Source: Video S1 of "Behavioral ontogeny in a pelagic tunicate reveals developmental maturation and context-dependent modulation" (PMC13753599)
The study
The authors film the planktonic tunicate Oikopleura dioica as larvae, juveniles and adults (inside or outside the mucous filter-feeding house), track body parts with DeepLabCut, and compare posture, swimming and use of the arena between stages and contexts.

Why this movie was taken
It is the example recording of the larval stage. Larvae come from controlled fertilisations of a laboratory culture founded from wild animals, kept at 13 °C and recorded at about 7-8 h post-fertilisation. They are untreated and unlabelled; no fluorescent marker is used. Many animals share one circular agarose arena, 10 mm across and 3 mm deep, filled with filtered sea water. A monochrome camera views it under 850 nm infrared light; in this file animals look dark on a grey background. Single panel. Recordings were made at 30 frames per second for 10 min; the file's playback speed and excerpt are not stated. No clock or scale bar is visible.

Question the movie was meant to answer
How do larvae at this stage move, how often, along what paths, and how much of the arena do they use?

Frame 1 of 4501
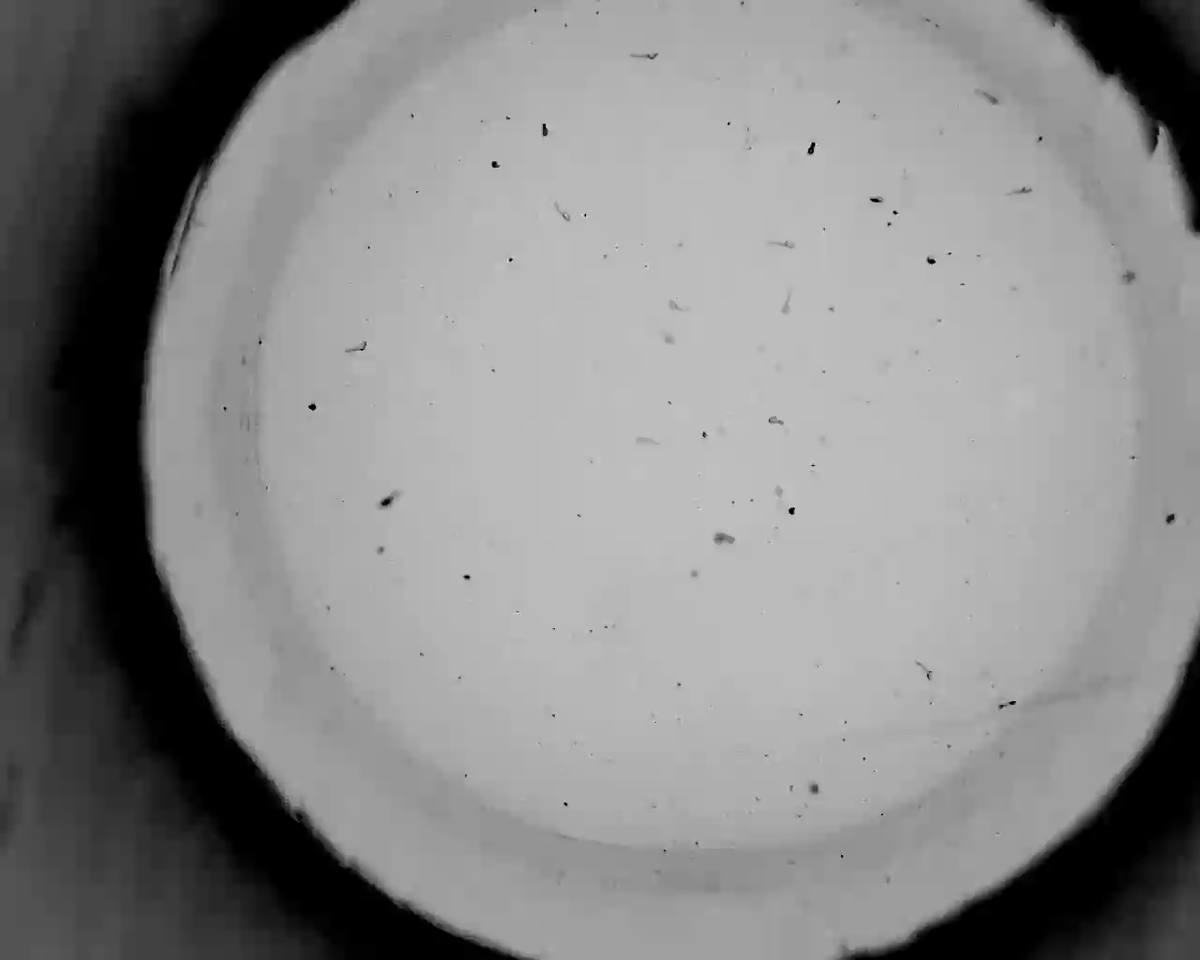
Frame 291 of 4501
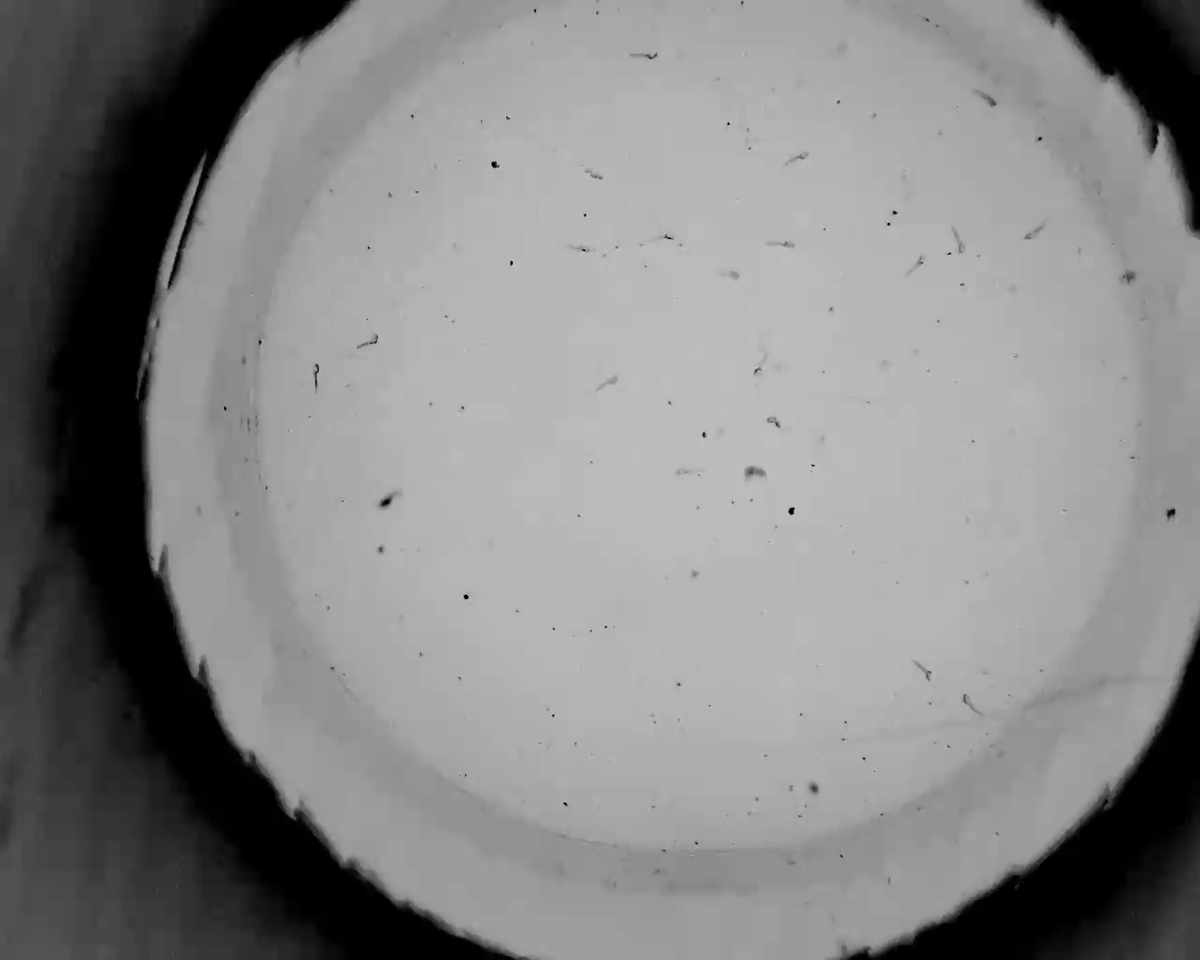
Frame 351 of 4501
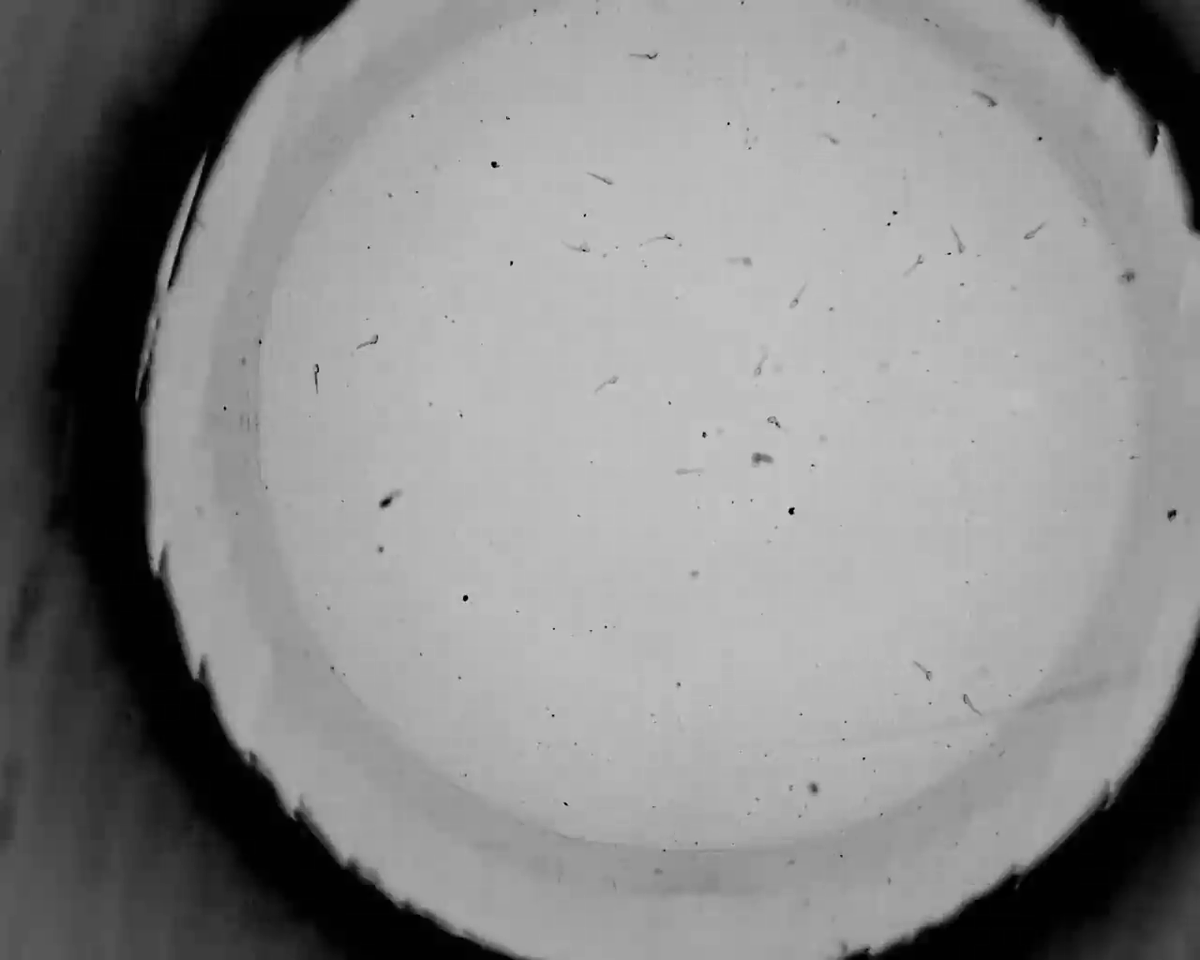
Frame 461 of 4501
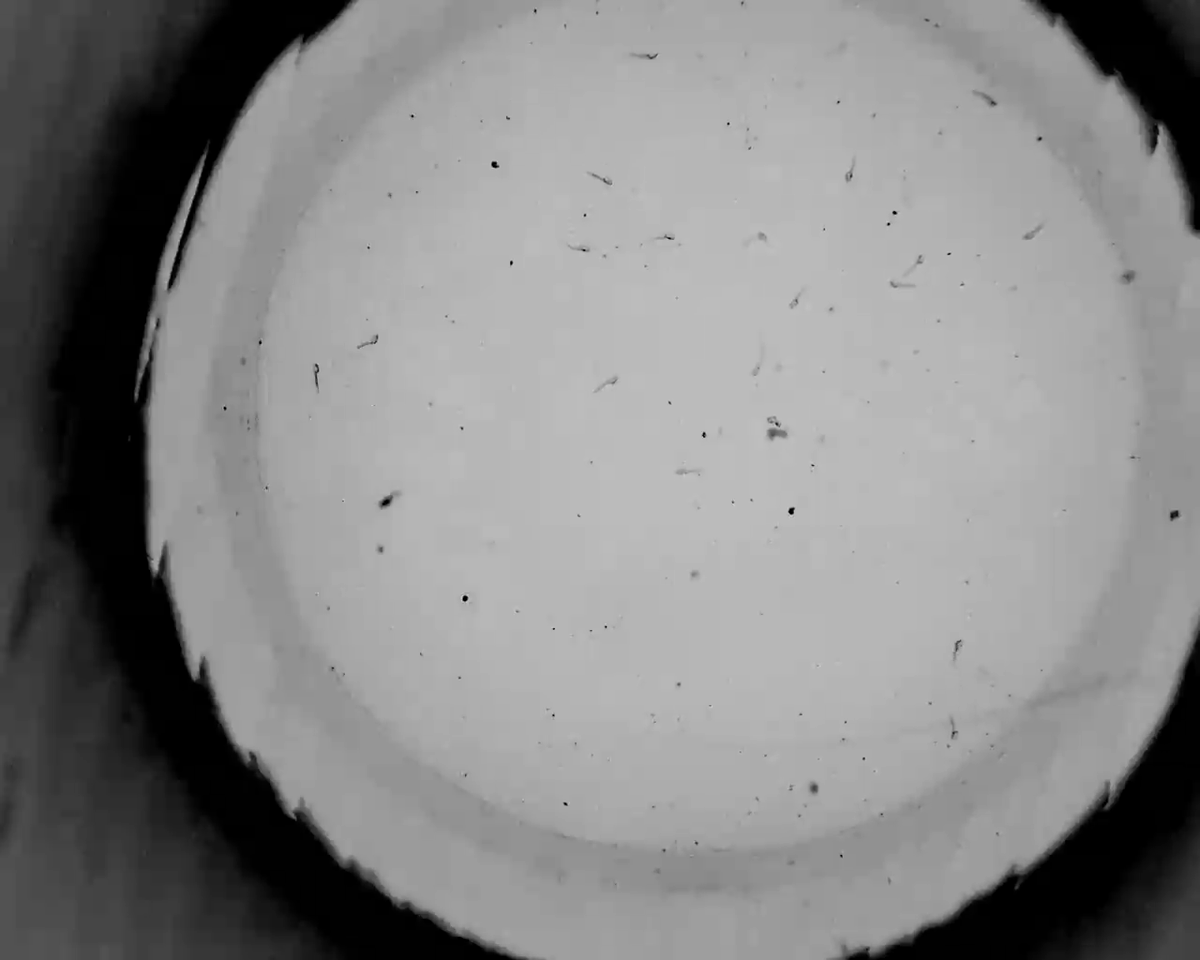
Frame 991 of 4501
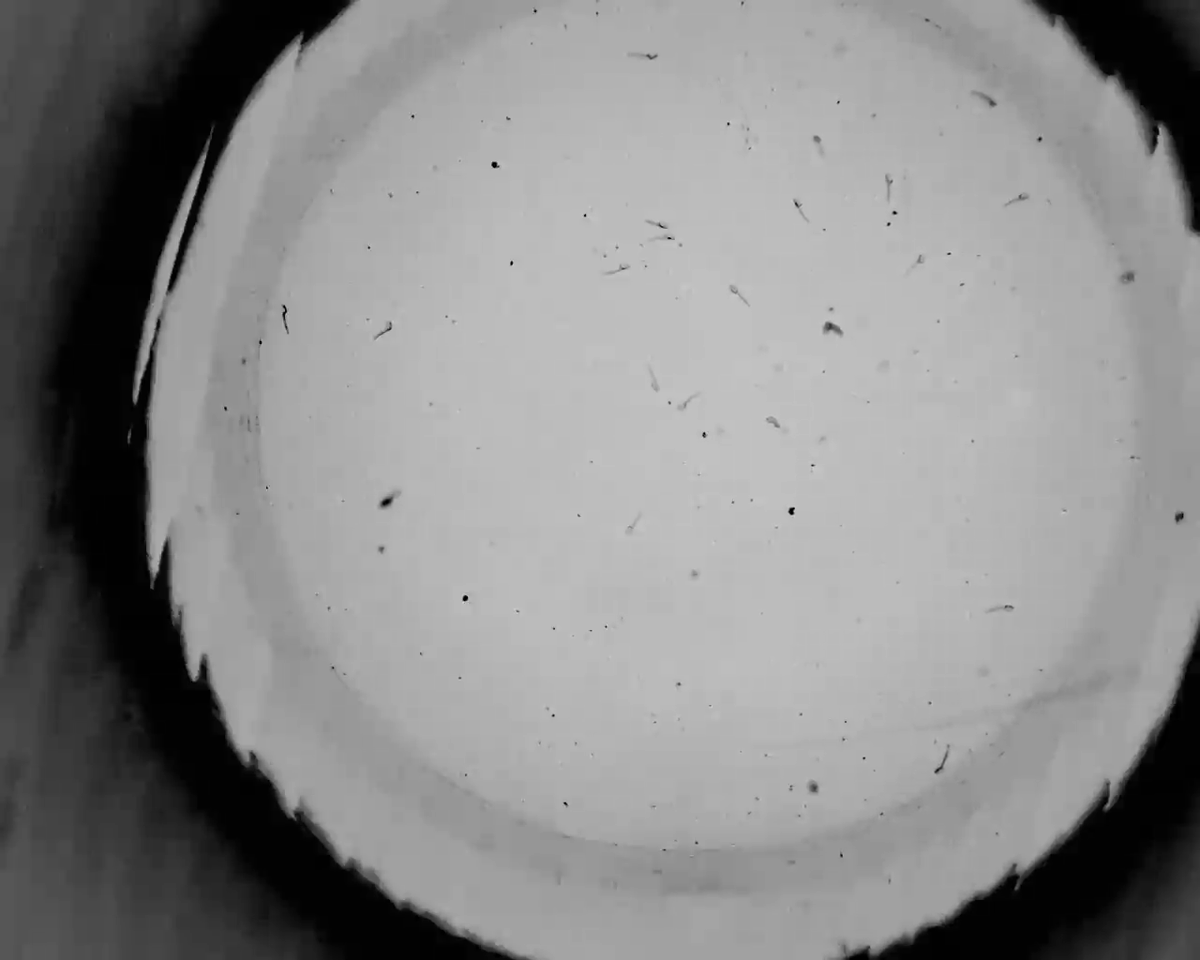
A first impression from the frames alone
A nearly stationary larva ratchets round in one rotational direction over many bouts. Seen in the close-ups: the larva barely leaves its place, but its tail direction goes from left (frame 1), to down-left (1286), down (1929), down-right (2315-2701), right (3472) and up-right (3986-4321). This is well over half a turn, always anticlockwise, in small steps made at its regular bouts. The notes called these slight separate turns and did not join them. Inference: a fixed left-right imbalance in the bout, or a permanently bent trunk-tail junction, turns each burst into a similar rotation. With the body lightly held by the floor, the bout rotates rather than propels.

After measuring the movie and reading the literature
Larva circles one way in separate swimming bursts
One larva of a small sea-squirt relative swam round a small arc in 12 regularly spaced bursts, and its body axis ended up further round in the same direction after each; whether its slightly bent body is the cause is untested.

What is missing comes first. The cause needs tail-beat frames within bursts and knowledge of which side of the larva faces up. Neither is in these frames, and the test of constant direction in other larvae was not significant.

A larva of Oikopleura swims in brief bursts separated by long pauses. The first reader saw one larva turn through more than half a circle, always anticlockwise, while hardly moving. The rotation is real; 'hardly moving' is not. From median images of each pause, its body axis goes from 19 to 241 degrees in 12 of 12 anticlockwise changes, 11 of them free of the contact with a neighbour. Measured by the tail alone, the burst near frame 1545 is about 8 degrees clockwise, so that burst is best called null. Drift within pauses adds up to about 14 degrees, so most of the turn comes from bursts.

The neighbour that lies across this larva at frames 2841-3385 arrives from below and leaves to the upper right, while the focal trunk keeps pointing left. Eight steps had already happened. The larva advances 13-26 pixels in most bursts, and its rest positions fit a circle of 47 pixel radius, about half a millimetre. It circles rather than pivots.

Before contact the trunk is tilted towards the inside of the turn; after it the tilt readings are unreliable and do not all agree. A close-up of another larva shows a trunk set at an angle on the tail. Across the movie, tilt side matches turn side in 36 of 50 bursts, 29 of 41 without the focal larva, but bursts from one animal are not independent and 14 disagree. Step size triples while tilt does not grow. A bent swimmer is the best guess; a motor bias remains possible.

Among six other tracks with three or more clear turns, four keep one direction and two do not; after removing one bad link and one reversal, two are clean, one in each direction. Successive turns agree in 18 of 27 pairs (permutation p 0.13).

The paper says larvae make few changes in direction, yet Figure S8A plots a larval track that is nearly a semicircle of short segments and another of scalloped arcs, two of four examples, without comment on turning direction. Supplement pages with S2, S5, S7 and S9 were not viewed. Circular swimming is long known in ascidian tadpoles. What is left as new is a same-sign step per burst in an Oikopleura larva: a new case of a known kind.

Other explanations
1. Neural or muscular left-right bias in the bout, independent of resting bend (about 22%). For: constant sign, step size not following tilt. Against: at least one other larva reverses; untested without tail-beat frames.
2. Reader's mechanism, floor contact turning propulsion into rotation (about 10%). For: focal bouts are shorter (13-26 px) than in most others (about 40-80 px). Against: it propels itself along an arc. Depth not measurable.
3. Chance run in a selected animal (about 8%). For: other larvae not significant as a group. Against: 12/12 in this one.
4. Identity exchange (about 3%). Against; eight steps precede contact.
5. Passive rotation or drift (about 5%). For: +14 degrees of drift within rests. Against: fixed particles stay put, most rotation is at bouts, other larvae turn both ways.
6. Wall following (about 2%). Against: the focal larva is away from the wall; the wall larva has mixed signs (4/7).

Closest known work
Nearest: PMC8688927 (opened). It cites circular or curved swimming with rotation about the long axis in ascidian tadpoles (Grave 1920) and spiral, curved or erratic circular paths in Ciona, and reports asymmetric helical myofibrils that might drive rotation. Same: curved tunicate tadpole swimming with a body-asymmetry explanation. Left as new: an Oikopleura larva, with the arc divided into separate same-sign steps. PMC13753599 (source, opened): S8A plots curved larval tracks; no sign or per-bout step is stated. PMC8685292 (opened): zebrafish larvae with sustained individual left or right turning and no population bias; a neural basis, much longer persistence. PMC7921577 (opened): Oikopleura anatomy, no swimming found by the search words. PMC10688231: search abstract only; tail kinematics, not larval turning. Five searches (21, 22, 28, 34, 35) found no per-bout turn sign in Oikopleura larvae; older non-open literature was not reachable.

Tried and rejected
Rejected: pivoting in place (rest positions lie on a circle); identity swap; trunk-tail angles during contact (merged blob). Path-based unwrapping of turns above about 130 degrees gave inconsistent signs, so these were excluded; this removes the largest turners, and a visual reading that one of them turned about 190 degrees anticlockwise in several bouts is not counted. Some chains merge animals. Sign constancy without the focal larva was not significant (18/27). Step size did not follow tilt. Juvenile comparison uninformative. Not run: a per-animal test of tilt against turn sign.

